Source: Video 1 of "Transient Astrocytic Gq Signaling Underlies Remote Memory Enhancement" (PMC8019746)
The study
The authors made transgenic mice whose astrocytes carry Optoα1AR-EYFP, a light-activated Gq-coupled receptor, and test what brief activation does to astrocytes, neurons and behaviour.

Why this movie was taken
To record astrocyte calcium around a weak blue LED pulse (0.1 mW, 1 s, through the objective) in a urethane-anaesthetised adult mouse of the "patchy" line, in which only some astrocytes express the receptor. 9-cis-retinal was injected beforehand. Two-photon imaging, somatosensory cortex, 50-100 µm below the pia. Single panel: static green (Optoα1AR-EYFP) and static red (Rhod-2, calcium dye), overlaid with a changing pseudocolour map of Rhod-2 F/F0 (colour bar 100-300%, black/blue low to red/white high). At the start, solid circles mark EYFP-positive astrocytes; arrowheads with dotted circles mark EYFP-negative ones. Clock runs from -30 to 90 s, about 0.5 s per frame (inferred); a blue screen marks the LED at 0-1 s. Scale bar 50 µm.

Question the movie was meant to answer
Does astrocyte calcium change around the light pulse, and if so in which cells, when and for how long?

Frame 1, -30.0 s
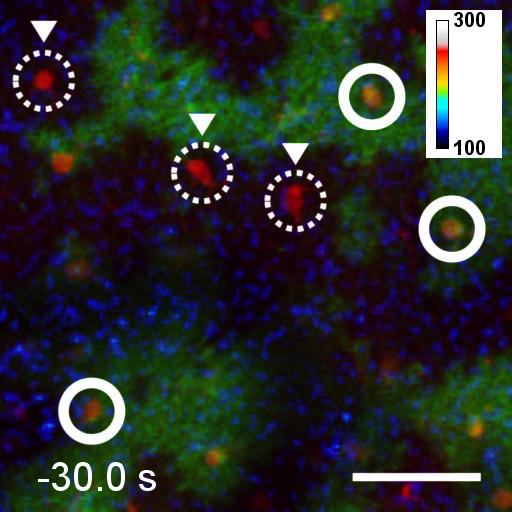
The cortical astrocytes are at rest, 30 s before the light. At this depth, mostly layer 1, each astrocyte has a small soma and a dense bush of fine processes that contacts synapses and vessels. Optoα1AR-EYFP fills diffuse, spongy territories around some somata, as expected for a membrane receptor carried mostly on fine processes. Other Rhod-2-loaded somata, including the three marked with arrowheads, lie in gaps with little EYFP, so the patchy line provides receptor-free neighbours within the same tissue.

Normally, noradrenaline released during arousal activates α1A receptors on astrocytes. Gq then drives phospholipase C to make IP3, which releases calcium from the endoplasmic reticulum, largely through IP3R2. Here light, with the supplied retinal as chromophore, should replace noradrenaline. The test is whether a weak pulse is enough, and whether any response stays in receptor-bearing cells or reaches their neighbours, perhaps through gap junctions or ATP.

For now, F/F0 shows only scattered specks near the bottom of the scale, and no soma or whole territory is raised. The specks are probably mostly noise in dim neuropil, though small process transients are possible. The bright somata show static dye loading, not high calcium. Urethane probably helps keep this baseline quiet, since anaesthesia suppresses astrocyte calcium signalling in other work.

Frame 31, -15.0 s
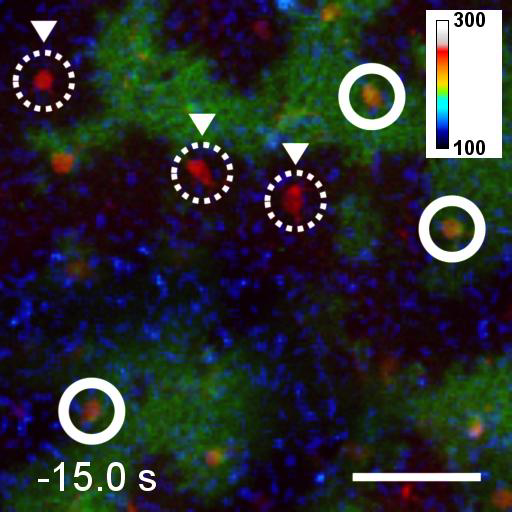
The astrocytes stay at rest, with receptor-bearing and receptor-free cells equally quiet. None of the six marked somata shows a sustained F/F0 rise over these 15 s, and no calcium wave crosses the tissue. Optoα1AR therefore drives no obvious calcium release before the pulse, even with retinal supplied and the imaging laser scanning. Because F/F0 reports only change from baseline, a steady, low level of receptor signalling would not show.

Low-level specks become somewhat denser in the neuropil around the lower-left EYFP territory at about -20 to -17.5 s, then thin out again. They stay near the bottom of the scale and do not merge into a cell-shaped signal, so noise in dim dye or slight tissue movement is the likeliest cause, though brief calcium transients in fine processes could contribute. One unmarked soma in the lower-right EYFP territory now looks slightly raised. If real, this is probably a small spontaneous fluctuation; the next frames must show whether it lasts.

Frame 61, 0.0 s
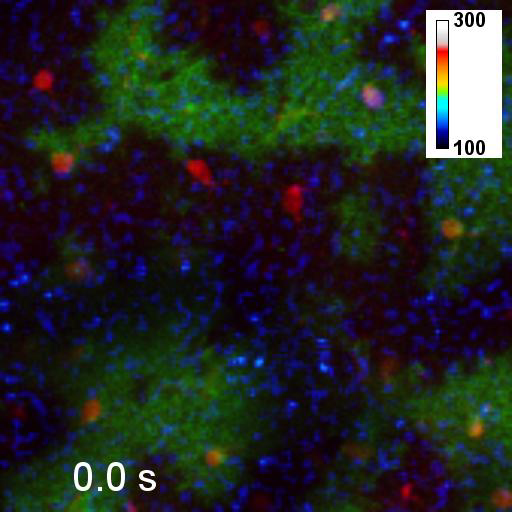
The astrocyte network is still unstimulated at 0.0 s, the last moment before the blue pulse, but it is not completely silent. A calcium transient builds at the lower margin of the upper-left EYFP territory from about -12.5 s, spreads to about 13 µm across at its peak near -7.5 s, where it reaches the lower-middle part of the scale, and has gone by -5 s. Its steady growth in one place makes random noise unlikely. It is probably a local release event in a group of fine processes or an endfoot, though its owner cannot be identified at this edge.

The lower-right soma flagged earlier stays slightly raised until about -7.5 s, then fades, which supports a small spontaneous fluctuation. The marked receptor-bearing soma at upper right shows a similar weak rise from -2.5 to 0 s. Because this precedes the light, any later response in that cell must exceed it. The three receptor-free somata stay flat, and no activity spreads between cells.

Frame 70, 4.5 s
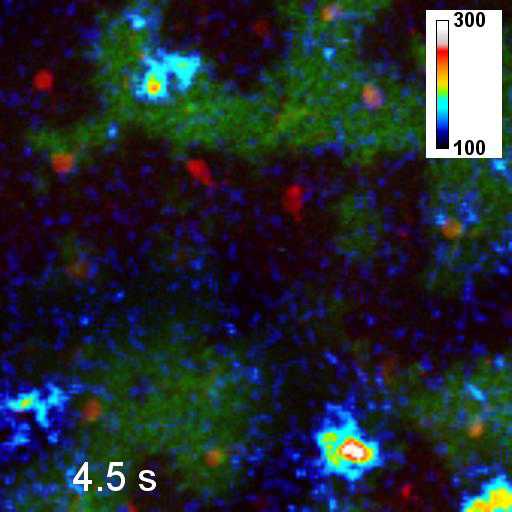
The astrocytes begin releasing calcium within 2.5 s of light onset, but only at separate sites. The pulse hides the tissue until 1.5 s, and the 2.0 s frame reads low everywhere, receptor-free tissue included, so probably the detector had not fully recovered and an earlier start cannot be excluded. At 2.5 s calcium already rises in processes of a cell between the two lower EYFP territories. By 3.0 s the bottom-right corner follows, and by 3.5-4.0 s sites at the left edge and in the upper-left EYFP territory join. The delay fits Gq signalling, with IP3 probably building to a threshold before release becomes self-amplifying.

In the strongest cell, calcium rises first in processes beside the dim soma, then the soma reaches the top of the scale by 4.5 s. No front links the sites, which argues for independent ignition over a wave.

Receptor abundance does not set the order. The upper-left site is EYFP-rich, but the strongest cell lies in faint EYFP, dim yet several times that around the marked receptor-free somata, in a region where the dye is dim too; the left-edge site shows almost none in this plane. The three marked receptor-free somata stay flat, and the upper-right soma does not exceed its pre-light rise.

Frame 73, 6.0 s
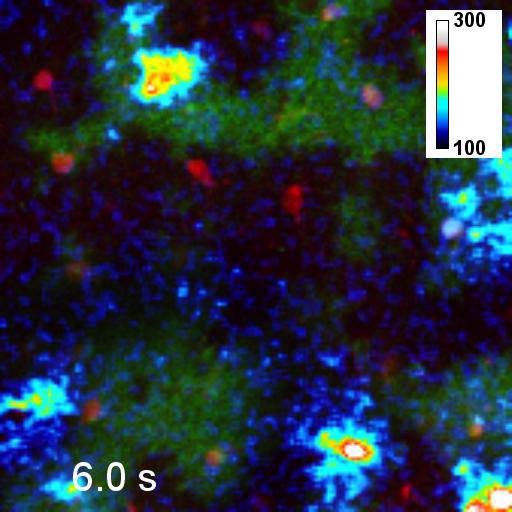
The astrocytes are turning local calcium release into cell-scale responses, and more of them are joining independently. In the right-edge EYFP territory, processes brighten from 4.5 to 5.5 s, and the soma beside them rises clearly only by 6.0 s (its whitish look is overlay mixing, not top-of-scale calcium). This repeats the processes-first order. The thin processes hold much of the receptor membrane in little volume, so IP3 probably reaches threshold there first. In the upper-left territory, two separate patches merge into one strong domain, as expected if calcium and IP3 recruit neighbouring IP3 receptors.

The strongest cell holds its soma at the top of the scale while calcium extends through its finer branches. The bottom-right cell now saturates too.

The right-edge response strengthens the link to receptor, yet much of the large lower-left territory stays quiet, so visible EYFP does not guarantee an early response. The marked receptor-free somata remain flat, and no front crosses the gaps between active cells.

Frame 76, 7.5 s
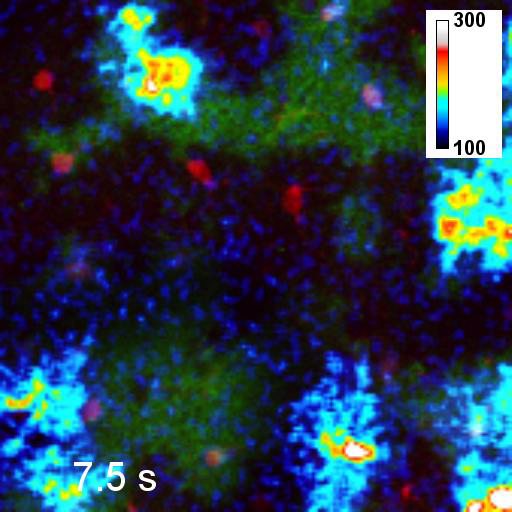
The responding astrocytes are now filling their arbors, and calcium release is spreading within cells far more than between them. The strongest cell keeps its soma at the top of the scale while a moderate rise extends into radiating fine branches, outlining the bushy territory typical of one astrocyte. IP3 and calcium probably recruit receptors along each branch; the lower signal there may partly reflect thin processes sharing each pixel with unresponsive neuropil.

In the right-edge EYFP territory, separate process signals merge within 1.5 s and the soma climbs into the upper scale, a steep phase that fits self-amplifying release. The upper-left domain joins the patch above it, and the left-edge response widens.

The lower-right EYFP territory now joins: its processes brighten by 7.0 s and its soma by 7.5 s, again processes first. It probably reached threshold late, though input from the saturated bottom-right neighbour is possible. The three marked receptor-free somata stay flat, and most of the lower-left EYFP territory is still quiet.

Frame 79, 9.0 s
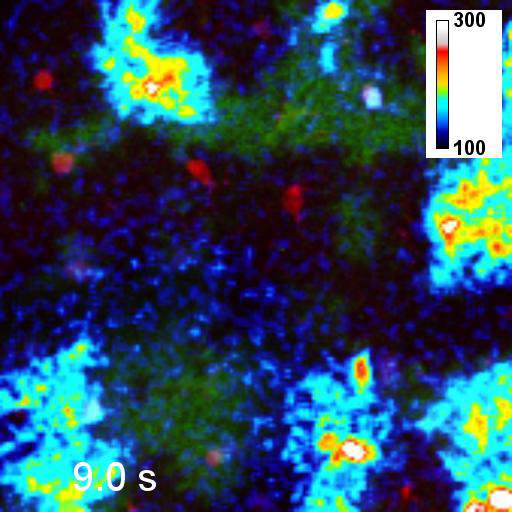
The responding astrocytes are consolidating whole-arbor calcium responses 9 s after light onset, well after the 1 s pulse ended, so release now probably runs on accumulated IP3 and calcium feedback. The right-edge soma reaches the top of the scale by 8.0 s, and the lower-right territory fills until it abuts its saturated neighbour. The left-edge response merges around the soma bordering the lower-left EYFP territory, which rises clearly only at 8.5-9.0 s, another processes-first sequence.

The strongest cell gains a compact hotspot at the far tip of its arbor by 8.0 s, away from the soma. This suggests a separate release site, perhaps an endfoot, although a neighbouring soma is possible.

Receptor-bearing tissue at the top also joins: a soma and the process below it rise together, and the marked upper-right soma now appears to exceed its pre-light rise. The marked receptor-free somata stay flat. Specks thicken around the mostly quiet lower-left territory at 9.0 s, but are not yet distinguishable from flicker.

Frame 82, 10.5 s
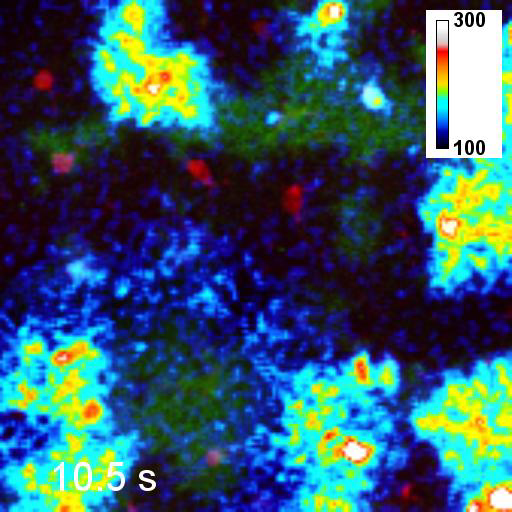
The astrocyte response is now splitting into two phases. The early cells are near their full extent, with the upper-left and right-edge domains barely growing, while later cells are still climbing. The soma bordering the lower-left territory rises steeply into the upper-middle scale, and a separate hotspot above it nears the top, so release within this responding domain is still uneven. Calcium fills more of the strongest cell's arbor, and a dim soma beside its tip hotspot now rises too. The top soma saturates, and the marked upper-right soma now clearly exceeds its pre-light rise.

The specks above the lower-left territory strengthen steadily over 1.5 s, together with two dim somata there, so they now look like a real, weak rise rather than flicker. The rise appears almost together, at about 10-10.5 s, in somata roughly 40 µm apart rather than sweeping from one to the other, which fits slow build-up within each cell better than a passing wave. Faint EYFP surrounds both somata, several times that around the marked receptor-free ones, so probably these are late, low-receptor astrocytes, though weak recruitment by neighbours through ATP or gap junctions is possible. The EYFP-rich core below stays mostly quiet. The marked receptor-free somata remain flat.

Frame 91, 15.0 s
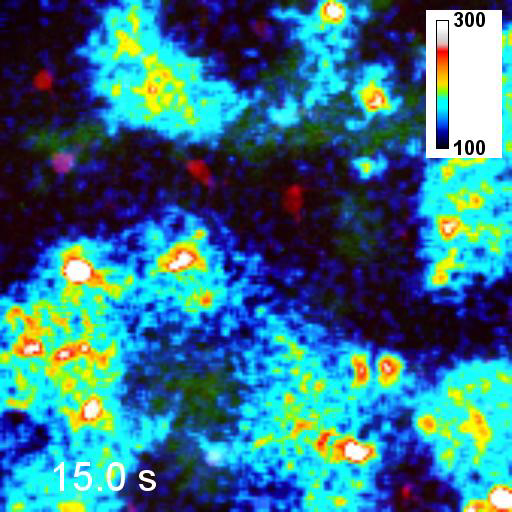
The astrocyte response is now staggered: early cells pass their peak while late cells ignite. In the upper-left domain the high-calcium core shrinks even as its margin spreads, and the right-edge and lower-right domains also weaken. SERCA reuptake, IP3 breakdown and IP3-receptor inactivation are probably beginning to outpace release.

The weak rise above the lower-left EYFP territory proves to be at least two full responders. The soma nearer the left-edge domain climbs without a break from 10.5 s, steepens near 12 s and saturates by 14 s; the second steepens near 13.5 s and saturates by 15 s. As both began their weak rise almost together, the 2 s gap probably reflects slower IP3 build-up in the second cell, although help through gap junctions or ATP is not excluded. In the first cell the soma leads its strong process signal, so processes-first is not universal.

The marked upper-right soma enters the upper scale as processes around it brighten. Calcium closes around the lower-left EYFP core, and a soma at its lower edge starts rising, yet the core stays low. A small EYFP patch beside a marked receptor-free cell also stays flat, so visible receptor does not guarantee a response. The marked receptor-free somata remain flat, which argues against indiscriminate spread.

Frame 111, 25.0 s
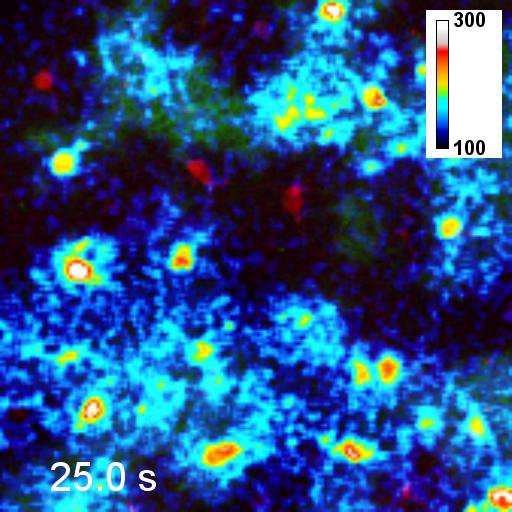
The astrocytes are returning calcium toward baseline, arbors before somata, while the last cells still ignite. The upper-left, left-edge, right-edge and lower-right territories fade to weak signal, yet most of their somata stay raised. Thin processes probably clear calcium faster because they have more pump-bearing membrane per volume.

Decline is not smooth. The strongest cell's arbor drops by 16.5 s, partly recovers at 20.0 s, then falls again, and the second soma above the lower-left territory also rebrightens. This suggests a weaker second release while IP3 remains raised.

The quiet lower-left EYFP core finally responds: its lower-edge soma climbs to the upper-middle scale by 19-20 s, and moderate calcium closes inward by 25 s, with small mid-scale hotspots from about 23 s. Its receptor delayed rather than failed, or active neighbours helped. The upper-right EYFP territory also fills from about 16 s.

A soma beside the thin left EYFP strip rises slowly from about 15 s, reaching mid-scale by 25 s with little arbor signal; it carries some EYFP, so it is probably another late receptor-bearing cell. The three marked receptor-free somata remain flat. An unmarked one, between the strongest and bottom-right cells, is crossed by a weak haze at 18-25 s, but it is no brighter than the tissue around it, so overlapping processes of its active neighbours are the likelier source.

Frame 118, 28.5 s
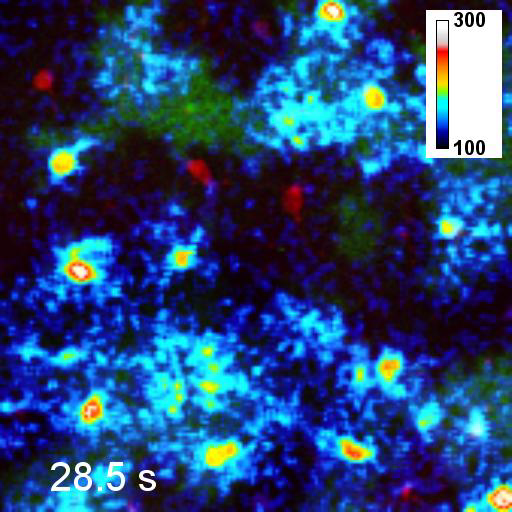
The astrocytes are now mostly clearing calcium, and no clear new cell ignites. Release no longer keeps pace with reuptake in most arbors: the upper-right EYFP territory loses its mid-scale patches, and its marked soma slips slightly toward the middle scale. The right-edge and lower-right somata fall too.

The lower-left EYFP territory is the exception. Its outer processes thin out, but the small mid-scale hotspots along its inner processes become most extensive near 27 s and persist to 28.5 s, while its lower-edge soma declines. This supports delayed release in the core, and shows that process and soma signals can be out of step within one territory. The hotspots may be thicker branches or clusters of IP3 receptors still being driven by residual IP3.

Somata outlast their arbors elsewhere: those at the top, the bottom-right and above the lower-left territory still reach the top of the scale, and the one beside the left EYFP strip holds steady. The three receptor-free somata remain flat, even as neighbours stay active.

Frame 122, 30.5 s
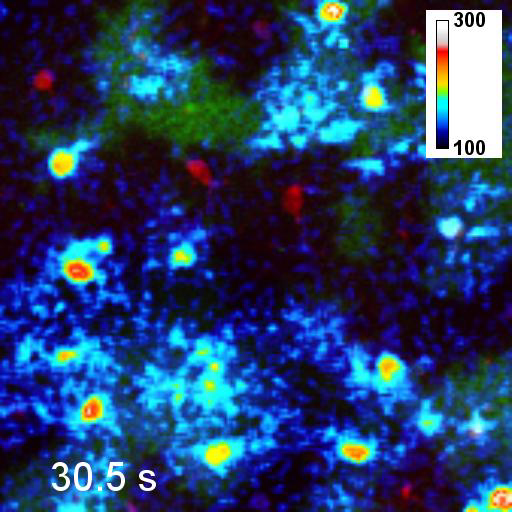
The astrocytes keep clearing calcium, but one small site releases it again against the trend. The right-edge soma drops from the middle to the lower-middle scale by 30 s, the second soma above the lower-left EYFP territory weakens, and the upper-right territory loses its last mid-scale spots while keeping patchy, lower calcium. The hotspots inside the lower-left core nearly vanish at 30.0 s and partly return by 30.5 s, so release and reuptake there are probably close to balance.

The clearest exception lies between the soma bordering that territory and the first soma above it. After a dip at 28.5-29.5 s, calcium there climbs into the upper-middle scale by 30.5 s, while both neighbouring somata hold or fall slightly. This is probably local re-release in a process or endfoot, driven by residual IP3 as IP3 receptors recover, though a small soma cannot be excluded. It may be the hotspot seen there at 10.5 s.

The soma beside the left EYFP strip stays raised. The marked receptor-free somata remain flat.

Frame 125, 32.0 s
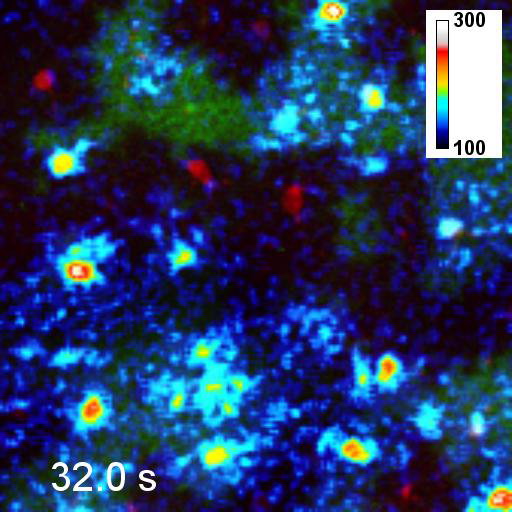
The astrocytes keep clearing calcium overall, but release still restarts at scattered sites within individual cells. The small site below the first soma above the lower-left EYFP territory falls back to the lower-middle scale by 32.0 s, so its re-release was brief and local. As it falls, that soma recovers slightly, staying near the top of the scale from 31.0 s. No front links the two, so separate release driven by residual IP3 is likelier than spread.

Process patches also brighten beside both raised somata between the two lower EYFP territories, one reaching mid-scale by 31.5 s, while the somata themselves change little. The hotspots in the lower-left core strengthen again and shift position, which fits IP3 receptors reopening at different points along the branches while IP3 remains available.

Clearance still dominates in the upper-right EYFP territory, where broad process signal breaks into small patches. The marked receptor-free somata remain flat.

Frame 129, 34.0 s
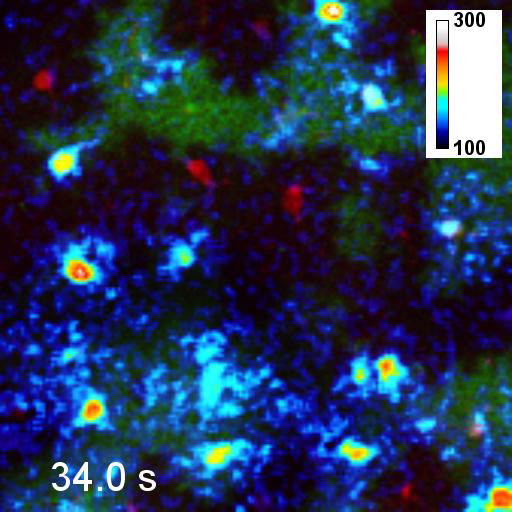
The astrocytes are now clearing calcium from the lower-left core too, so reuptake again exceeds release almost everywhere. Its mid-scale hotspots drop out one by one, the last by about 33.5 s, leaving a lower, patchy process signal that shrinks by 34.0 s. Intermittent mid-scale release in the core therefore lasted about 10 s, from near 23 s. Falling IP3 probably no longer re-opens enough IP3 receptors to offset SERCA, though weaker release could continue in the remaining patch.

The core's lower-edge soma holds near mid-scale while these processes fade, so somata again outlast arbors. The soma bordering that territory also barely changes, whereas the second soma above it weakens. Elsewhere, diffuse arbor signal disappears between the two lower EYFP territories and shrinks in the lower-right one. One bright process beside the upper soma between them stays near mid-scale, so clearance is not uniform even among processes.

The marked upper-right soma falls to lower-middle scale. The receptor-free somata remain flat.

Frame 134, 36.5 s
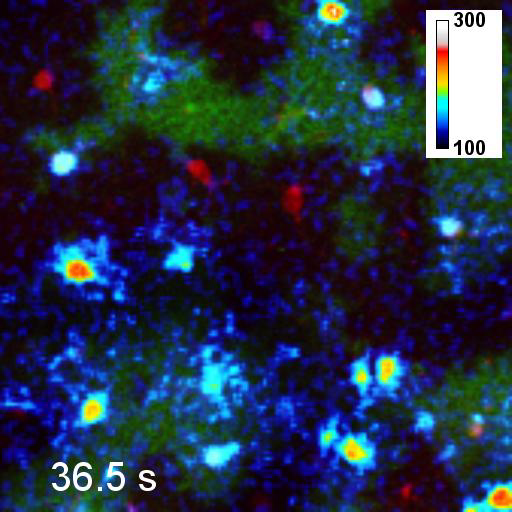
The astrocytes are now clearing calcium from their somata, the compartment that had held out after the arbors faded. The soma beside the left EYFP strip, steady until now, drops from mid-scale to the lower-middle range by 35.5 s (its whitish look is overlay mixing, not high calcium), and its short process fades too. The lower-edge soma of the lower-left territory falls in parallel, and the soma bordering that territory declines more slowly. The lag behind the arbors probably reflects the soma's larger store and smaller surface for its volume, with falling IP3 finally letting SERCA and plasma-membrane pumps win.

Clearance is not synchronised. The top and bottom-right somata stay high, and the first soma above the lower-left territory slips only slightly and keeps calcium in its nearby processes. The lower-left core also keeps one weak process patch. The lower soma between the two lower territories stays raised with small ups and downs, and a spot beside it touches mid-scale at 36.5 s; a single frame cannot tell brief local release from flicker. The marked receptor-free somata remain flat.

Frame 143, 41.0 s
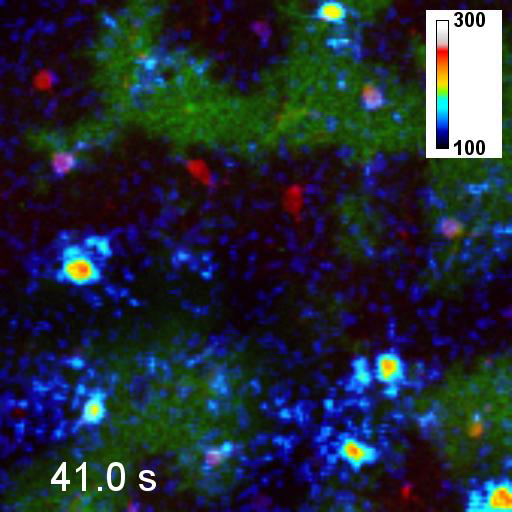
The astrocytes are diverging: several somata are well on the way to baseline while a smaller group still holds high calcium. The marked upper-right soma, the right-edge soma, the soma beside the left EYFP strip and the lower-edge soma of the lower-left territory have all dropped to about 120-126% by 41.0 s, so a small part of each response still remains. The second soma above that territory fades into scattered specks. The lower-left core's last process patch breaks up by about 39 s, so weak release or slow clearance there outlasted its hotspots.

The first soma above that territory, the two between the lower territories and the bottom-right one stay in the middle to upper scale, while the top soma and the one bordering the lower-left territory slip. Most of the long-lasting cells have faint or moderate EYFP, so a brighter receptor signal does not mean a longer response. Slower IP3 breakdown or calcium extrusion could explain them, though dim resting dye also inflates F/F0.

The spot beside the lower soma is back to a low, flickering level by 39 s. The receptor-free somata stay flat.

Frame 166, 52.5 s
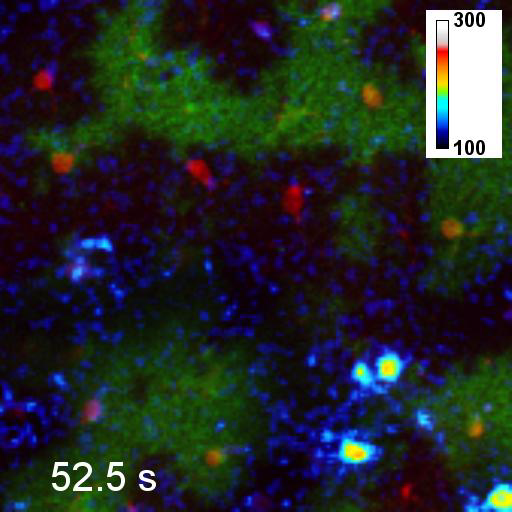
The astrocytes are completing their recovery almost everywhere, and sustained calcium is now confined to three cells, two between the lower EYFP territories and one at the bottom-right. The upper-right, right-edge, strip and lower-left lower-edge somata reach baseline by about 43-45 s. The first soma above the lower-left territory falls from the upper scale to the lower-middle by 45 s and is low by 52.5 s. The top soma and the one bordering that territory also approach baseline, and the last specks in the upper-left domain and lower-left core fade.

In that first cell, a process beside the soma now stays brighter than the soma itself, so arbors do not always clear first; residual local release or slow clearance could explain this.

The two somata between the lower territories hold near mid-scale with little net loss, whereas the bottom-right one declines slowly through this interval. The structure beside the upper soma brightens near 43 s, then persists as a fluctuating compact spot. Prolonged IP3-driven release is probably balancing extrusion in the first two, with extrusion gaining in the third. An unmarked soma with little EYFP in the upper gap is faintly raised, by 10-20%, too late and weak to link to the pulse. The marked receptor-free somata remain flat.

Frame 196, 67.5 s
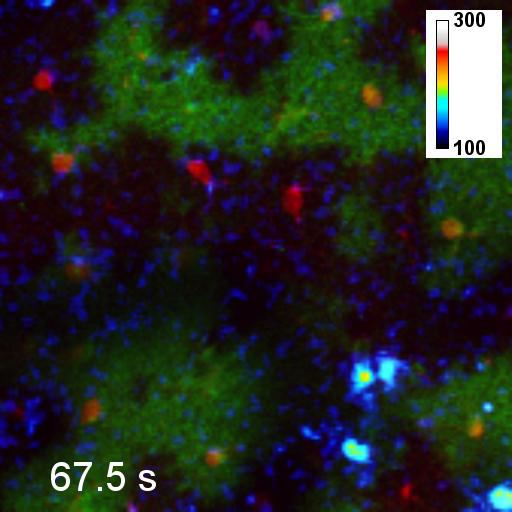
The three lingering astrocyte sites still release calcium, but in slow, repeated bursts superimposed on a decline. The compact structure beside the upper soma between the two lower territories fades to the lower part of the scale by 57.5-60 s, refills from 62.5 s, reaches the upper scale at 65 s and is back near mid-scale by 67.5 s. Its soma dips, recovers and falls with it, so they may share one cell or be coupled. The lower soma instead rebounds at 62.5 s and is already falling at 65 s, which argues against one common drive. Residual IP3 with IP3 receptors cycling through inactivation and recovery would fit, though spontaneous activity is possible this late.

The first soma above the lower-left territory and its lingering process finish returning to near baseline by about 60 s. A weak patch in the upper-left EYFP territory and a small spot near the lower-right soma show that minor local release continues elsewhere. The marked receptor-free somata stay flat.

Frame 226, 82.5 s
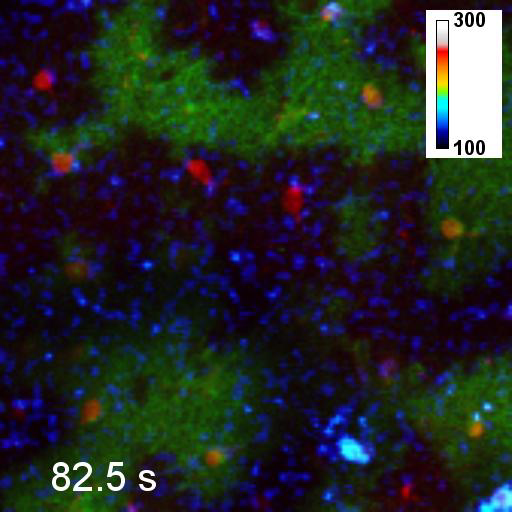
The astrocytes now end one of the three lingering responses, while the other two persist at a lower level. The upper soma between the lower EYFP territories and the compact structure beside it decline together from 67.5 s. The structure is gone by 72.5 s and the soma is near baseline by about 75 s, with no rebound by 82.5 s. Their joint shutdown strengthens the idea that they share one cell, in which IP3 has probably fallen too low to restart release.

Meanwhile the lower soma's nearby processes fill at 70 s and the soma peaks near mid-scale at 72.5 s, then settles lower by 75 s and holds there. Rising as its neighbour clears again argues for cell-autonomous cycling. The bottom-right cell also weakens after 72.5 s but stays raised.

A spot in the upper-left EYFP territory flares at 77.5 s and is gone by 80 s, so brief local release still occurs, perhaps spontaneously. The marked receptor-free somata show no sustained rise.

